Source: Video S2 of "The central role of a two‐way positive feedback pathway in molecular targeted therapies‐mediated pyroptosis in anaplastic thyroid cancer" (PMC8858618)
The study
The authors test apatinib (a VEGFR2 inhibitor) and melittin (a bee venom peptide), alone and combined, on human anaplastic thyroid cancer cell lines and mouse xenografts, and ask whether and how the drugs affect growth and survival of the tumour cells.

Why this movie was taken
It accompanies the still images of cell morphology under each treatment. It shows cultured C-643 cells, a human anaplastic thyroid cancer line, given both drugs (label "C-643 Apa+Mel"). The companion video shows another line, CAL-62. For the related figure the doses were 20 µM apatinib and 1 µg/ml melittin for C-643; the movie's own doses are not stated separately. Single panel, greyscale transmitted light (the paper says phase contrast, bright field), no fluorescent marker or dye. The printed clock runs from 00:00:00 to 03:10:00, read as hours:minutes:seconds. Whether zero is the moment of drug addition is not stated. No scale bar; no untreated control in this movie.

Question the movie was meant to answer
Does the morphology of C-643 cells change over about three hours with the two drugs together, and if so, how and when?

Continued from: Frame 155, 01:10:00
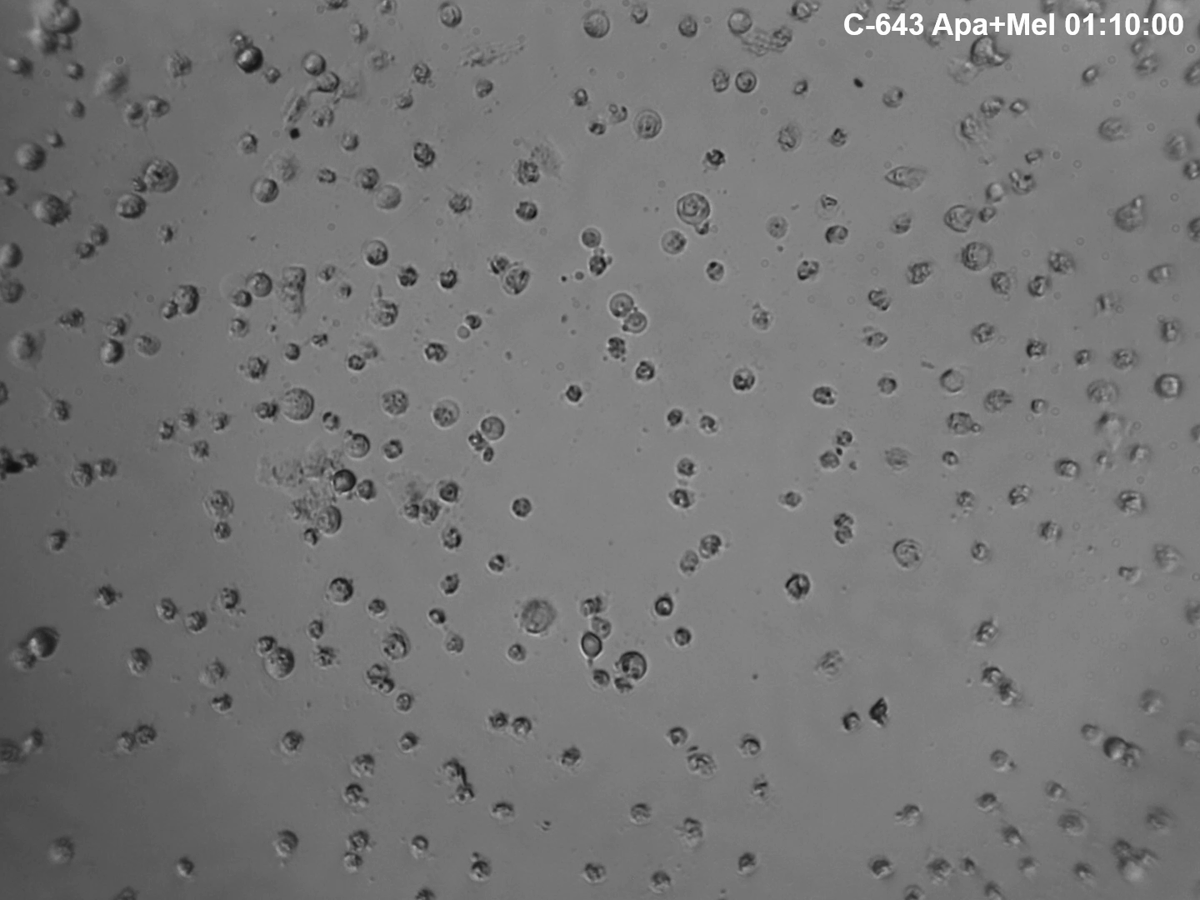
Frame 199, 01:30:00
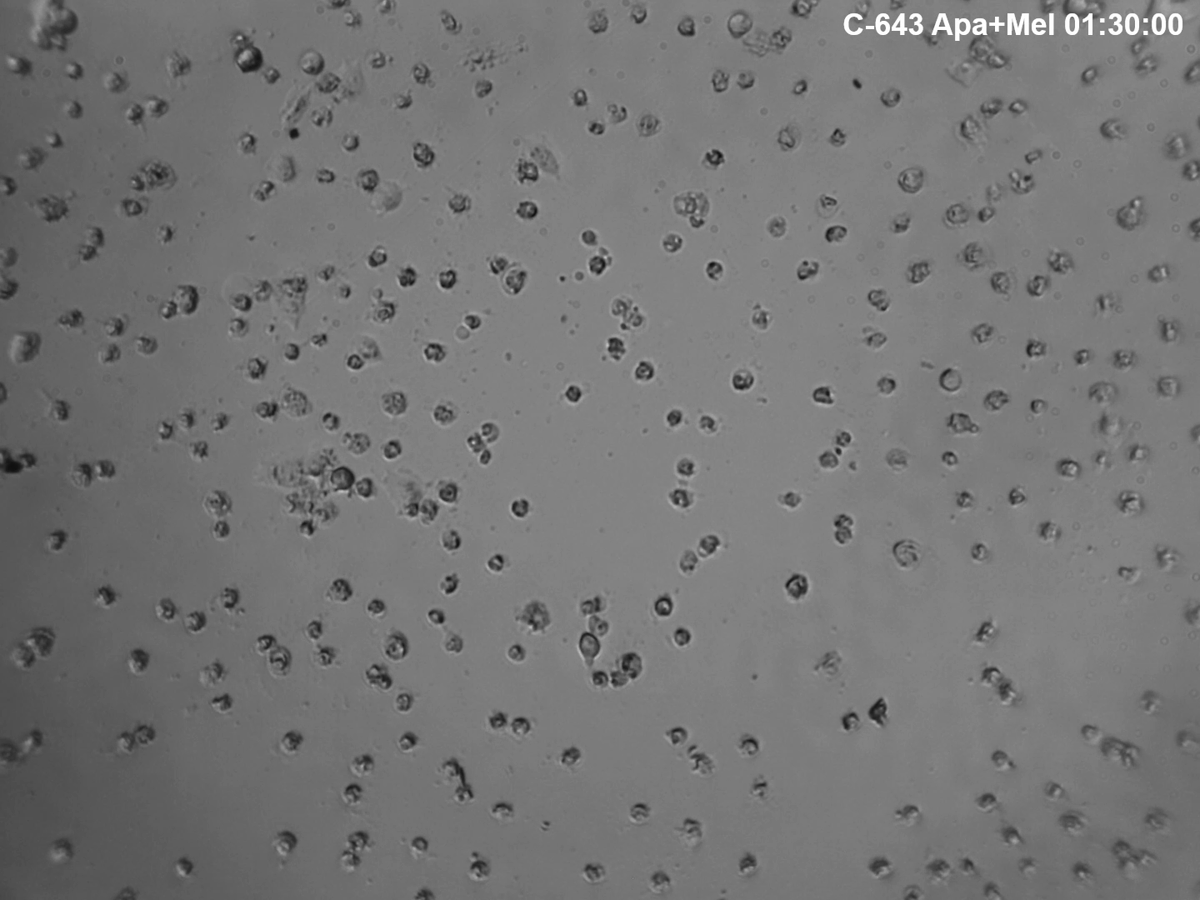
The C-643 cells are using up their remaining round stage: collapse now outpaces new rounding, leaving few intact spheres. The large sphere above centre and the one in the lower middle lost their rims by 01:20. In the touching pair between them, one cell collapsed by 01:20 and its partner by 01:30, both leaving small remnants. The two left-hand cells that rounded by 01:10 stayed spherical at 01:20, then became rough by 01:30. So the round stage can last tens of minutes but gives way within one ten-minute step, as if accumulating damage crosses a threshold in each cell separately. Melittin lesions outrunning membrane repair could do this; a regulated pore pathway could too.

A smooth cell at upper left instead widens and fades to a ghost, which probably reflects water entry and loss of cytosol. Its neighbour stays compact. An elongated cell at upper right rounds late, and a few crisp spheres persist.

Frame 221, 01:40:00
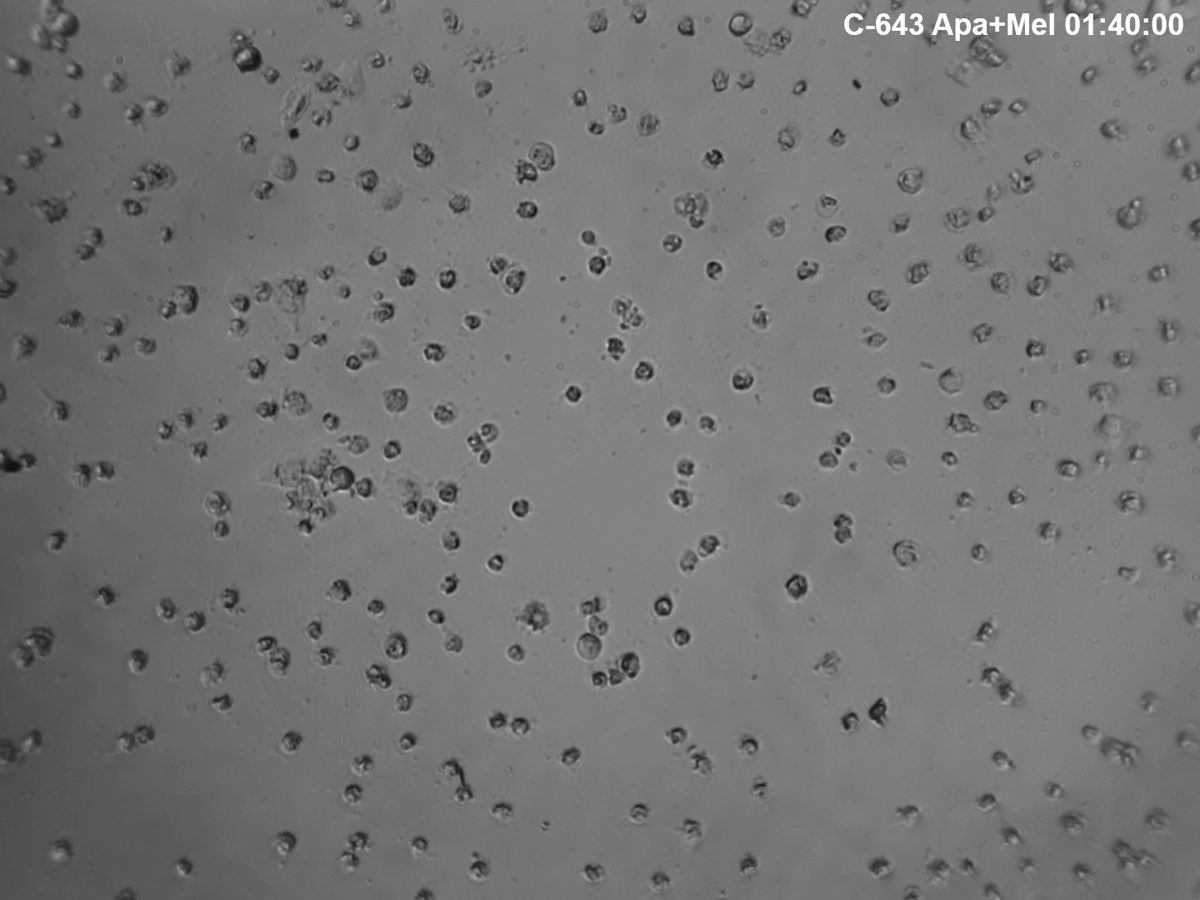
The C-643 culture is slowing down, probably because few cells with intact membranes are left to fail. Most collapsed cells keep the same shape and place, which again fits remnants with no active contraction or orderly fragmentation.

The remaining cells still change individually. At the left edge, a large smooth cell has become a smaller, grainy body. The crisp sphere right of centre has faded and perhaps widened slightly, but it keeps an unbroken round outline, so it may be taking in water, or lifting within the focal depth, without having failed. The ghost at upper left has paled further, which fits continued loss of cytosol, although no dye confirms it. The early balloon above the left-hand cluster is now very faint beside its unchanged dense body, as expected if its contents are equilibrating with the medium.

Late cells are still rounding: a flat, ragged cell above centre is now a clear-rimmed sphere, and the teardrop in the lower middle has lost its tail and become a paler, broader sphere, perhaps taking in water. A dark sphere in the left cluster and another at upper left persist, so susceptibility remains uneven.

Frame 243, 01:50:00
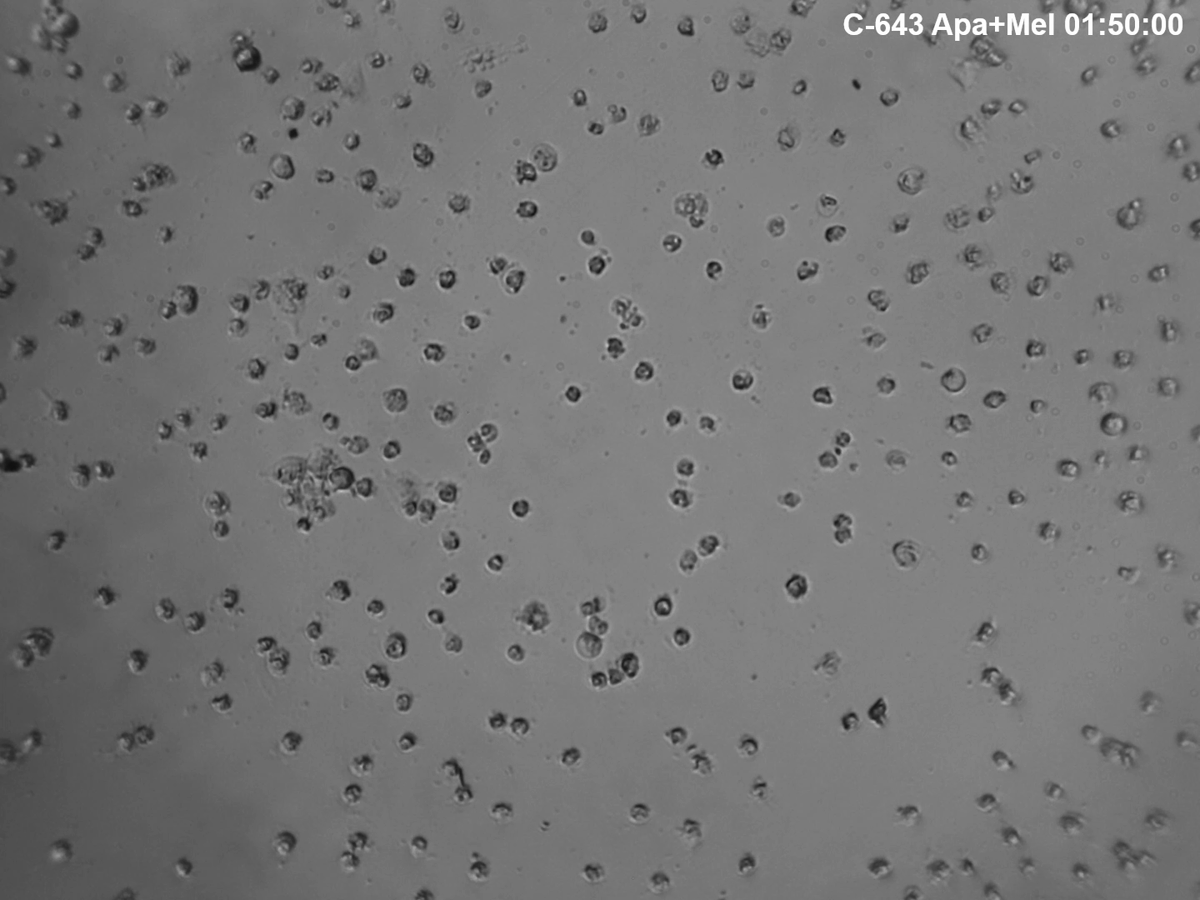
The last spread C-643 cells are now rounding up, so the culture has slowed without stopping. At upper left a flat elongated cell has become a sphere, and in the left-hand cluster a flattened cell has drawn its sheet into a rounder body, as lost adhesion plus cortical contraction would do. Three pale, faint cells, one at upper left and two toward the right, have gained crisp dark rims while their neighbours look unchanged, so a general focus shift does not explain it. For the upper-left cell, which lay flat earlier, thickening into a sphere fits best. The sphere right of centre was already round and crisp before it paled, so it more probably regained refractility by shedding water or shifted in height. Either way, a cell emptied of cytosol should not regain contrast.

Paleness alone is therefore not proof of leakage. The upper-left ghost has shrunk to a grainy body, so its broad, pale form was a passing stage, not an end state.

Collapse still follows: a crisp sphere at the top edge has become a dull remnant. The late spheres probably face the same fate, while most remnants stay unchanged.

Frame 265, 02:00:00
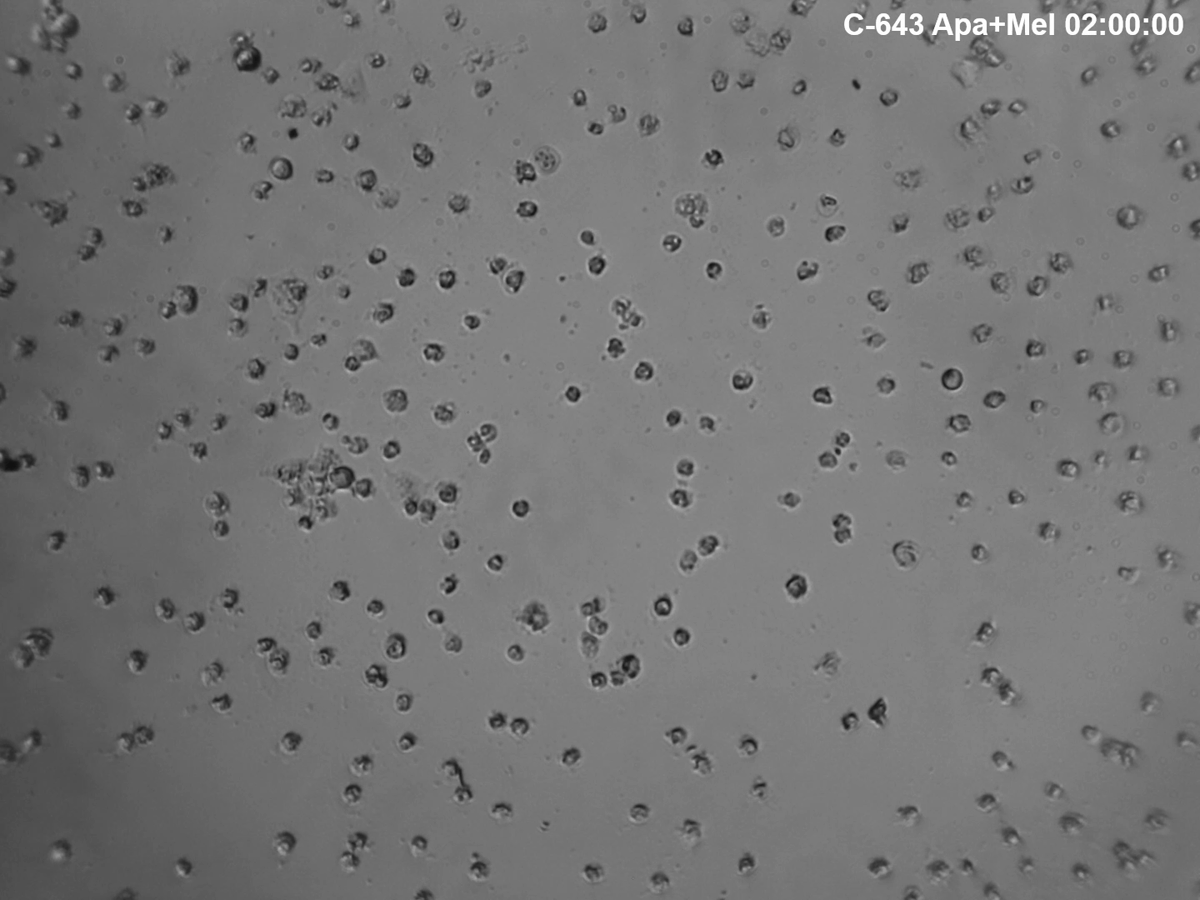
The C-643 cells that rounded late are now failing too, so lateness delayed collapse rather than preventing it. The broad, pale sphere in the lower middle has shrunk to a grainy body, and the one above centre has faded to a speckled disc without its clear rim. The two cells that rounded by 01:50, at upper left and in the left-hand cluster, are already rough. Membranes damaged past repair, losing ions and then cytosol, would explain both outcomes, but regulated pores remain possible.

The three pale cells that had gained rims have diverged. The one at upper left is crisper; one on the right has become smaller, darker and smooth, probably by further rounding or volume loss through an intact membrane. The other on the right has lost its rim and gone pale. Regained contrast therefore marks a passing intact stage, not lasting recovery.

The dark spheres at upper left and in the left cluster still persist, while most remnants are unchanged.

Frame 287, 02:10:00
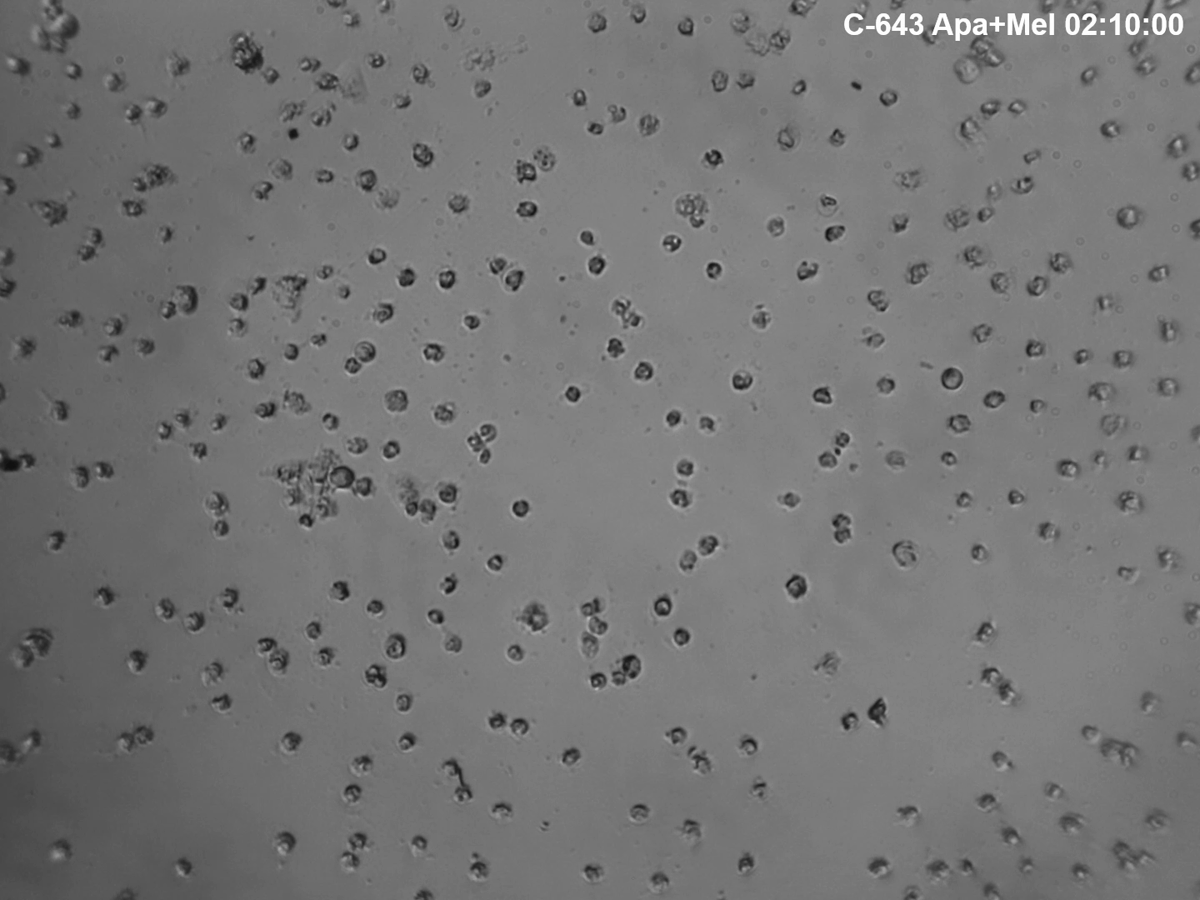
The most persistent C-643 cells are now failing as well, so long survival in the round stage reflects delay rather than resistance, at least in some cells. The dark sphere at upper left, intact through many earlier frames, has become a rough, granular, still dark body within ten minutes. The nearby cell that had grown crisper by 02:00 has lost its rim and faded. Such abrupt loss of a smooth outline again suggests leakage through a failed membrane, with melittin the likely cause, but no dye tests this.

The two clearest holdouts remain smooth. The one in the left cluster is essentially unchanged, while the rim of the one right of centre is slightly weaker, perhaps because water is beginning to enter. The speckled disc above centre has shrunk to a grainy remnant, so a broad, faded outline is again a passing stage.

A few cells still enter the path: a tapered cell left of centre and a flat, pale one at upper right have rounded into clear-edged spheres. Most remnants are unchanged.

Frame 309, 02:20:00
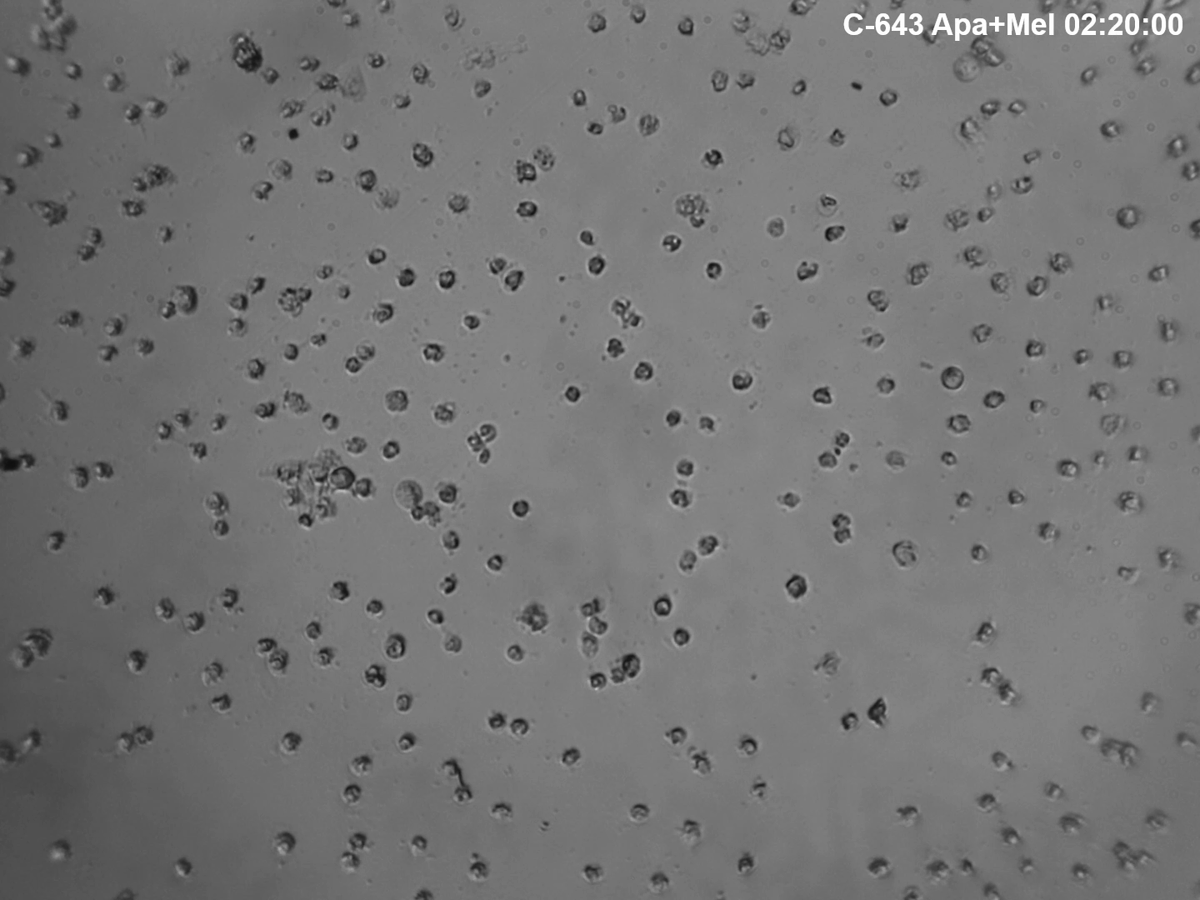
The last flat C-643 cells are still entering the path, and one is now rounding straight into a swollen form. Left of centre, beside two small remnants, a thin, ragged cell has become a large, pale sphere with a clear outline. Loss of adhesion would make it round, but its breadth and low contrast suggest that water is also entering, probably through melittin-damaged membrane. Another ragged, spread cell farther up has instead drawn into a compact, lobed, granular body; it may have passed through a round stage between samples, or contracted and blebbed directly.

The tapered cell that had rounded by 02:10 is already a smaller, paler remnant, so its round stage was brief compared with that of the holdouts. Those in the left cluster and right of centre remain round; the latter is slightly wider with a weaker rim, which fits slow water entry but does not prove it. Most remnants stay unchanged, with no recovery or respreading.

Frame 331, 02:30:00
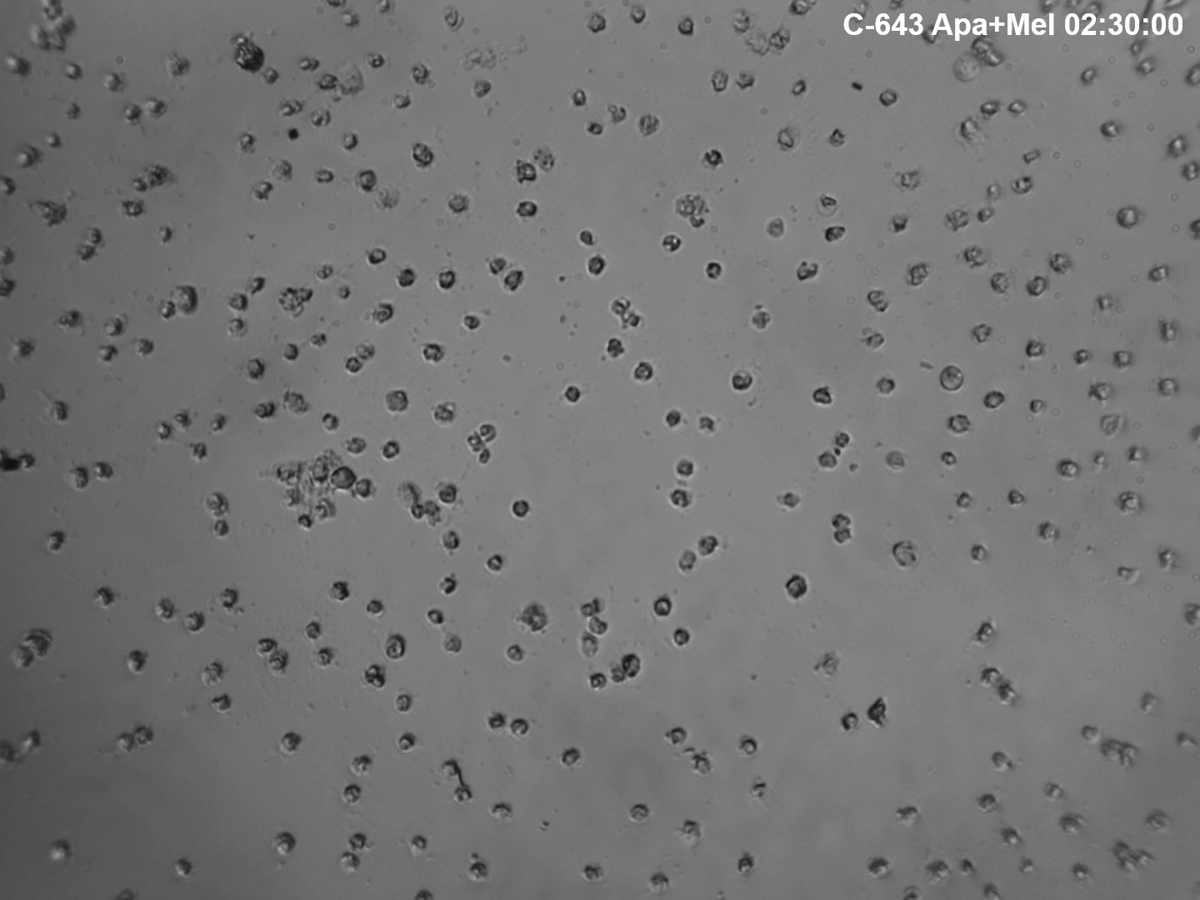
The pale, swollen C-643 form has proved short-lived: the large sphere left of centre, which had rounded by 02:20, is now a smaller, grainy, irregular body. A membrane too leaky to hold the water and solutes inside would first let the cell swell, then let it slump as cytosol escapes; melittin lesions remain the likely cause, though a regulated pore would look alike.

The holdout right of centre stays round but has a thinner rim and more distinct dark contents, and it is now about a fifth wider than at 02:10, while its neighbours look unchanged. This supports the slow water entry I suspected, although no dye shows whether the membrane is still sealed. The holdout in the left cluster keeps its dark rim, so the two are diverging.

The few remaining flat cells are still pulling in. A thin triangular cell at upper left has become a rounded, granular body, and one in the left cluster has gathered into a thicker body against the holdout. Most remnants are unchanged, and none respreads.

